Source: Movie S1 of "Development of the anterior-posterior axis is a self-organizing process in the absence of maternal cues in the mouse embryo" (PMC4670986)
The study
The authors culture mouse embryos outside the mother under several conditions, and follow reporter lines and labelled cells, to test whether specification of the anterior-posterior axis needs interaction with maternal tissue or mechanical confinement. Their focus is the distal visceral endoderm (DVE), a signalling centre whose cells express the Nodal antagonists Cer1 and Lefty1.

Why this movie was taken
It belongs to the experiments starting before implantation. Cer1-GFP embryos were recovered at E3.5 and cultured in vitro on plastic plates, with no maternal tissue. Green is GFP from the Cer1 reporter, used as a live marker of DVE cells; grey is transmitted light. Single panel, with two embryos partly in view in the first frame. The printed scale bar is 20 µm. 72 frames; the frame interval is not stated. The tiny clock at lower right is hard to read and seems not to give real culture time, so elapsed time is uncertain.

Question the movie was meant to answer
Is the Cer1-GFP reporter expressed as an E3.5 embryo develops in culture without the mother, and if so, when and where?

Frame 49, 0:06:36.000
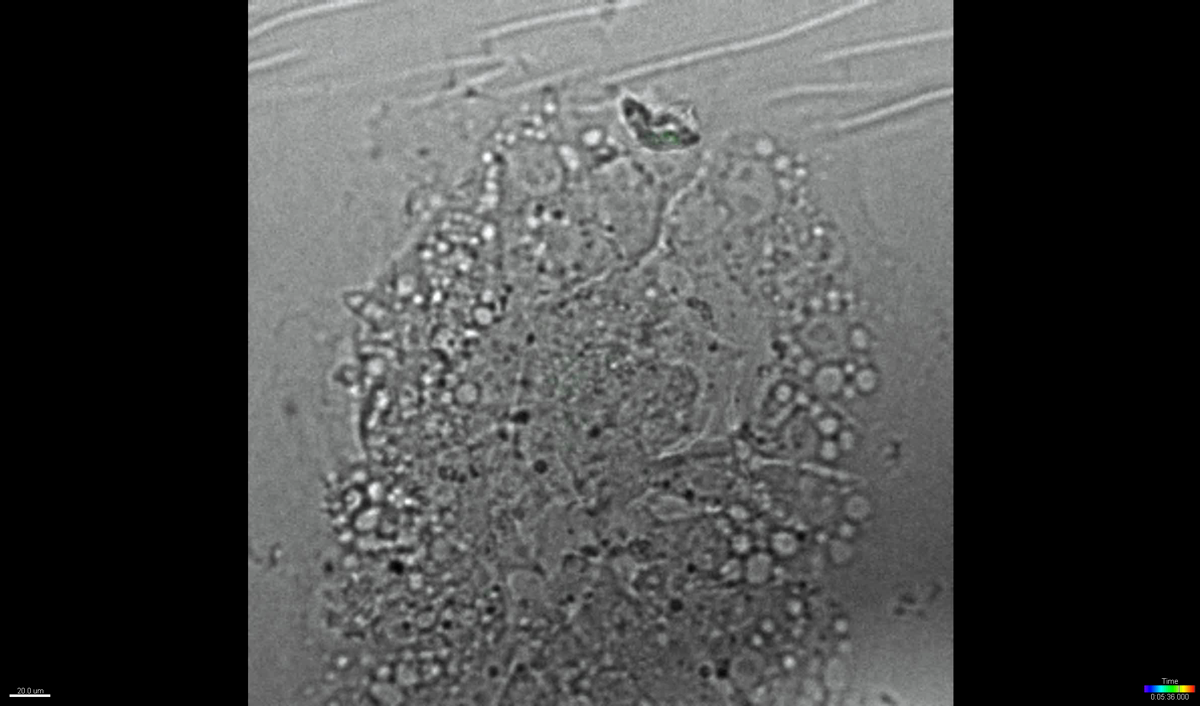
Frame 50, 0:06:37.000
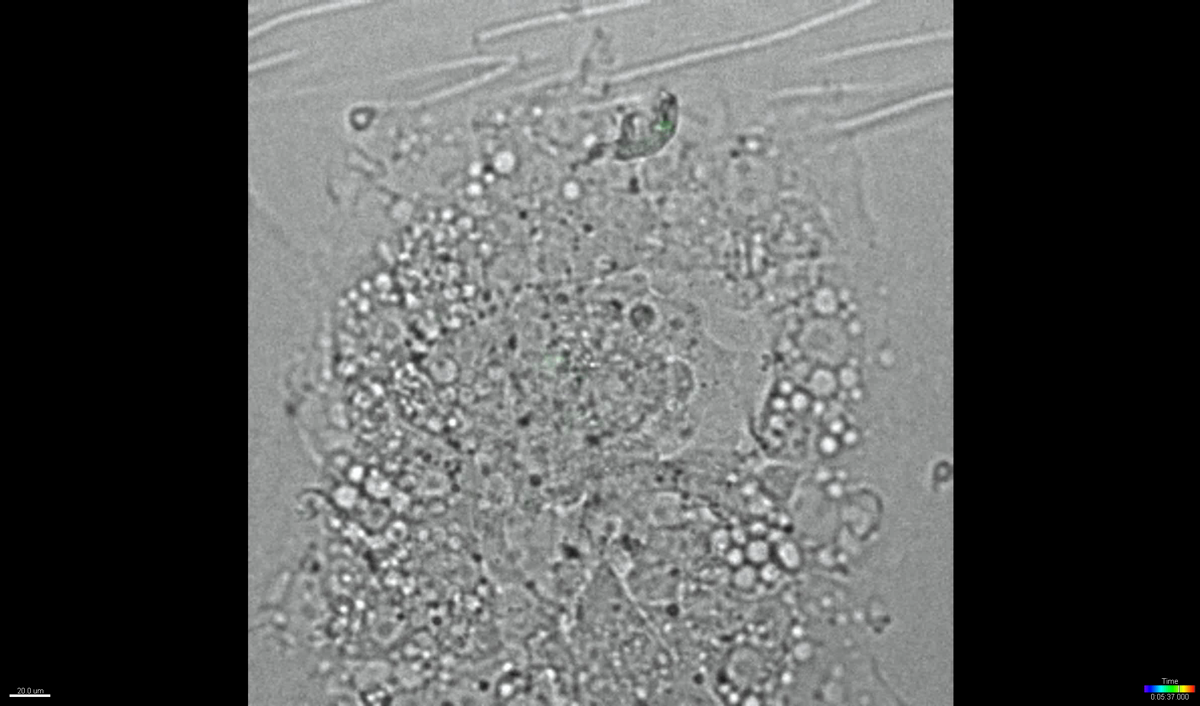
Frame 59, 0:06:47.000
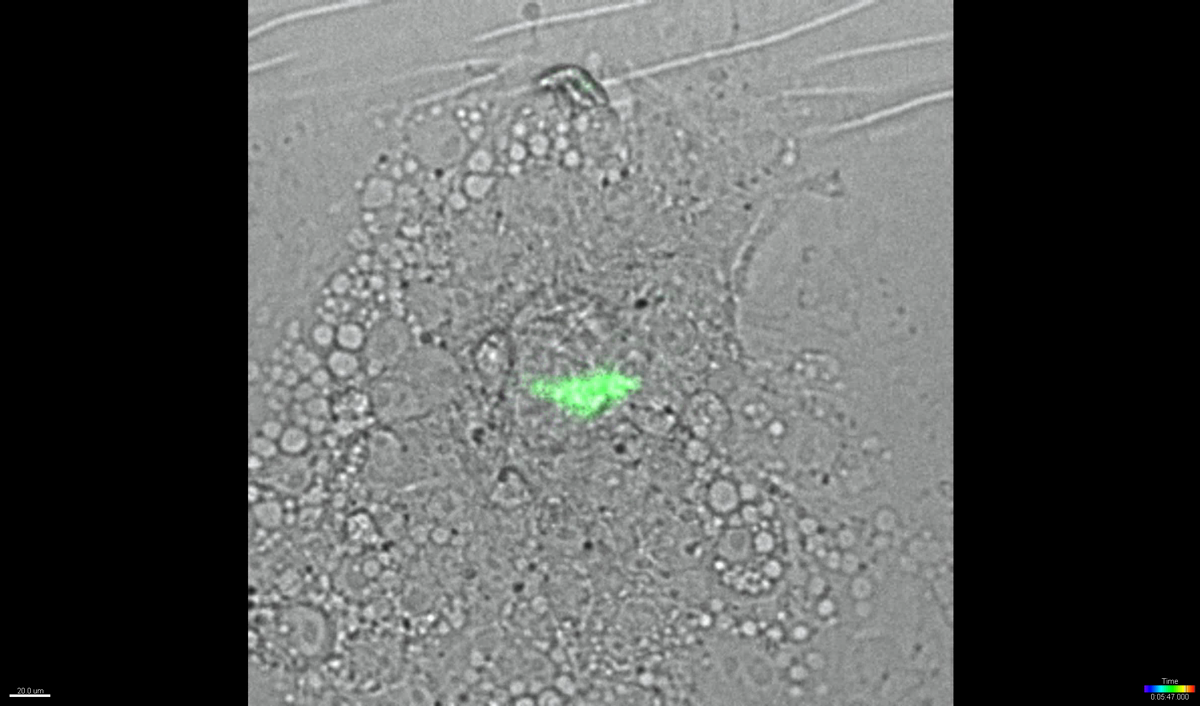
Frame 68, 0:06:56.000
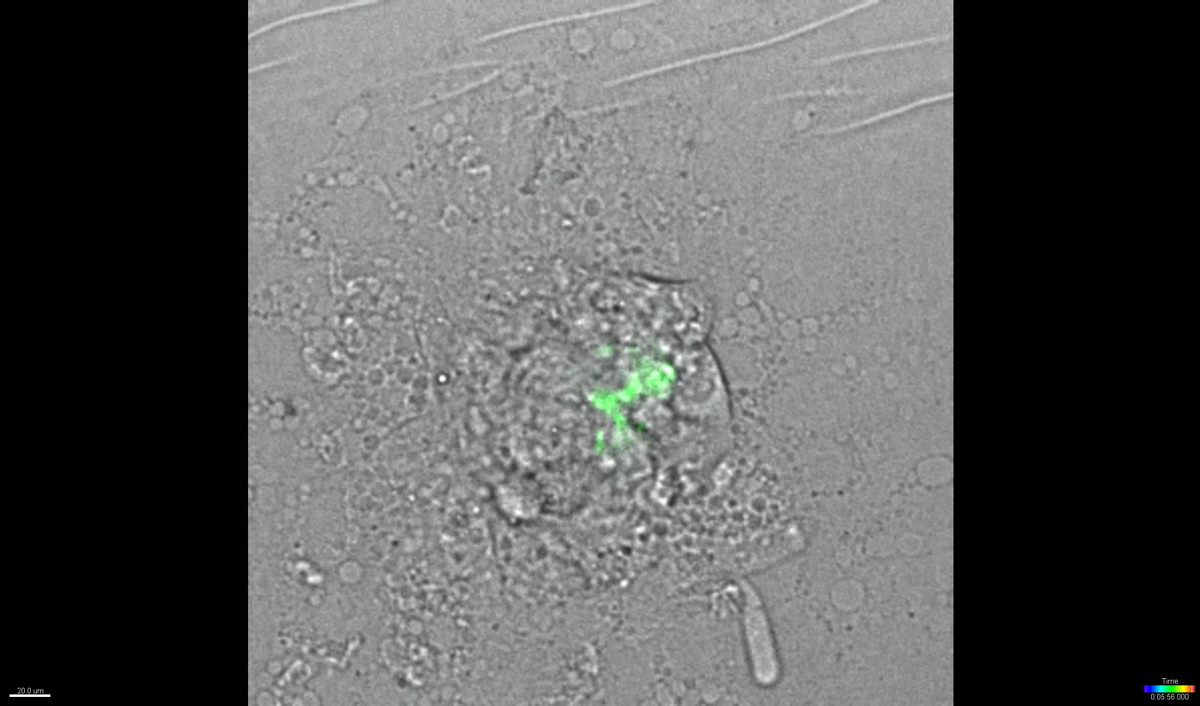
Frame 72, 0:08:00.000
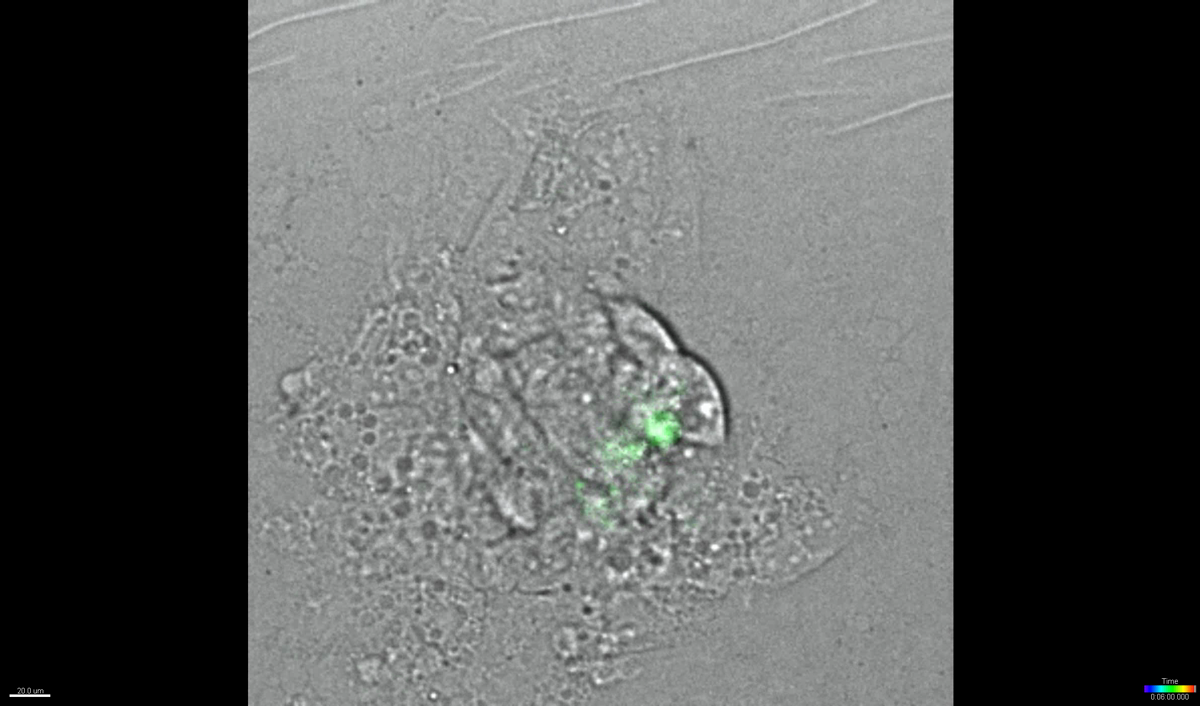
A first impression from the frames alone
One Cer1-GFP wedge divides into two compact groups of similar size, then partly rejoins. Seen: a continuous wedge at frame 61 becomes a dumbbell at 63 and two separate bright groups at 65. By 67-69 the signal is branched and reconnected. Known: the DVE normally moves as a connected population, and more than one Nodal-inhibiting source could disturb a single axis. Inference: without egg-cylinder confinement the group may lose cohesion and briefly form two sources. A fold between lobes could also split a flat sheet in projection.

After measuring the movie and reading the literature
A green cell patch briefly looks like two
In one cultured mouse embryo, a small patch of cells marked as the future head-side signalling centre shows as two clumps for about an hour; the gap is real in the picture, but the movie cannot tell whether the cells truly separated, and nothing shows that two signalling centres formed.

What cannot be tested comes first. The movie has no depth series, membranes, nuclei or Nodal readout, so it cannot show whether the two clumps lost contact, or whether either acted as a signalling centre. Everything below is one event in one embryo.

Just after a blastocyst spreads on plastic, a few cells switch on the Nodal antagonist reporter Cer1-GFP. The first reader saw this patch divide into two and partly rejoin. The division is in the pixels: two main pieces in 2 of 2 frames (64, 65) at every threshold, against one piece in 6 of 6 frames 58-63, with the neck at 10-12% of the lobe peaks. Areas are similar (1845 and 1821 px at 65). The history differs from the report. GFP begins as a spot, is two patches 34 um apart at frame 54, fuses by 58, then opens again. Lobe centres are already 25-29 um apart before the split and 31-34 um during it, so mostly the neck empties. Rejoining is weak: 68 is joined, 69 is two again and 70-71 are three or four pieces. Figure S1A times give 30 min per frame, so the clean split lasts about an hour.

I first suspected focus drift or a fold. Measurements went against this for the split itself: dish scratches and GFP edges stay steady in 60-65, area is constant, and the bright-field gap is unusually dark only at frame 66. Focus does drift after 65, so the later branching is less safe. A thin or out-of-view bridge still remains possible: stacks were 8 um apart, and figure S1A at 35:30 shows near frame 71 much brighter signal than the movie, with a different focus. I put a hidden bridge at about 45% and real loss of contact at about 40%.

Either way this looks like rearrangement of a few-cell patch. The authors count about 2-8 Cer1-GFP cells at E5.0 (S2C). In Movie S2 the domain is in two or more comparable pieces in 62-77 of 269-281 GFP-positive sampled frames, returns to one, and still ends lateral. That is one further embryo; S3 was not testable.

The two-source idea is not supported. The authors print lobes in this embryo (S1A), separate cells in another (S1E) and scattered patches in 8.6% of hanging-drop embryos (S4D-E). Breakup of the later AVE is known in planar-polarity mutants (PMC3274502). Only the hour-long gap is left as new.

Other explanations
A. Real loss of contact, (ii) above, about 40%. For: sharp gap, constant area, stable focus; neighbour exchange is normal in this epithelium (PMC4216468). Against: pieces of the pattern existed before the wedge; no membranes; only 2 frames.
B. Division or rounding with daughters separating, about 12%. For: 39 divisions of Cer1-GFP cells scored in 7 embryos, and few cells are present. Against: no nuclei, no mitotic figure seen, lobes large for single daughters (inference).
C. Two functional Nodal-inhibiting centres caused by lack of confinement, under 2%. For: the authors do report several separate Cer1-GFP patches ('random') in 8.6% of 35 hanging-drop egg cylinders (S4D-E). Against: here the clumps are 31-34 um apart for about 1 h, with no signalling readout and no confined control.
D. Focus or display artefact as sole cause, about 1%. Against: every threshold in 2 of 2 frames, constant background, steady scratches.

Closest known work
Nearest: PMC4670986 (source, opened). Same: this embryo in lobed form (S1A), strings and separate cells (S1E), separate patches in some unconfined embryos (S4D). Differs: no timing or discussion of a split.
PMC3274502 (opened, passages): AVE normally migrates as one group; in a low-rosette model and in 6 of 8 ROSA26-Lyn-Celsr1 embryos it is dispersed, with several groups shown. Same: breakup of the marked group. Differs: later stage, mutant, cell outlines seen.
PMC4216468 (opened, passages): AVE cells exchange neighbours in a continuous epithelium; explains contact loss, later stage.
PMC5686177 (opened, passages): few Lefty1 founder cells in the blastocyst; no splitting in the passages read.
PMC6553843 (opened, passages): Cer1-GFP with concerted divisions; no splitting in the passages read.
PMC10476174 (opened, passages): no DVE splitting in the passages read.
Left as new: only the roughly 1 h open gap in one embryo.

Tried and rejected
- Focus drift as cause of the split: rejected for 60-65 (scratches and GFP edges steady), kept as possible for 66-72.
- A fold seen in bright field: not demonstrated; the gap is unusually dark only at frame 66.
- Signal loss making the gap: area is constant.
- Equal lobe brightness: rejected, clipped.
- Display artefact or repeated frames: background constant, all frame differences 8 or more.
- Movie S3 counts: rejected, neighbours and a fixed spurious object.
- On-screen clock: not used.
- Positive control: the same segmentation finds two patches at frame 54, visible by eye.

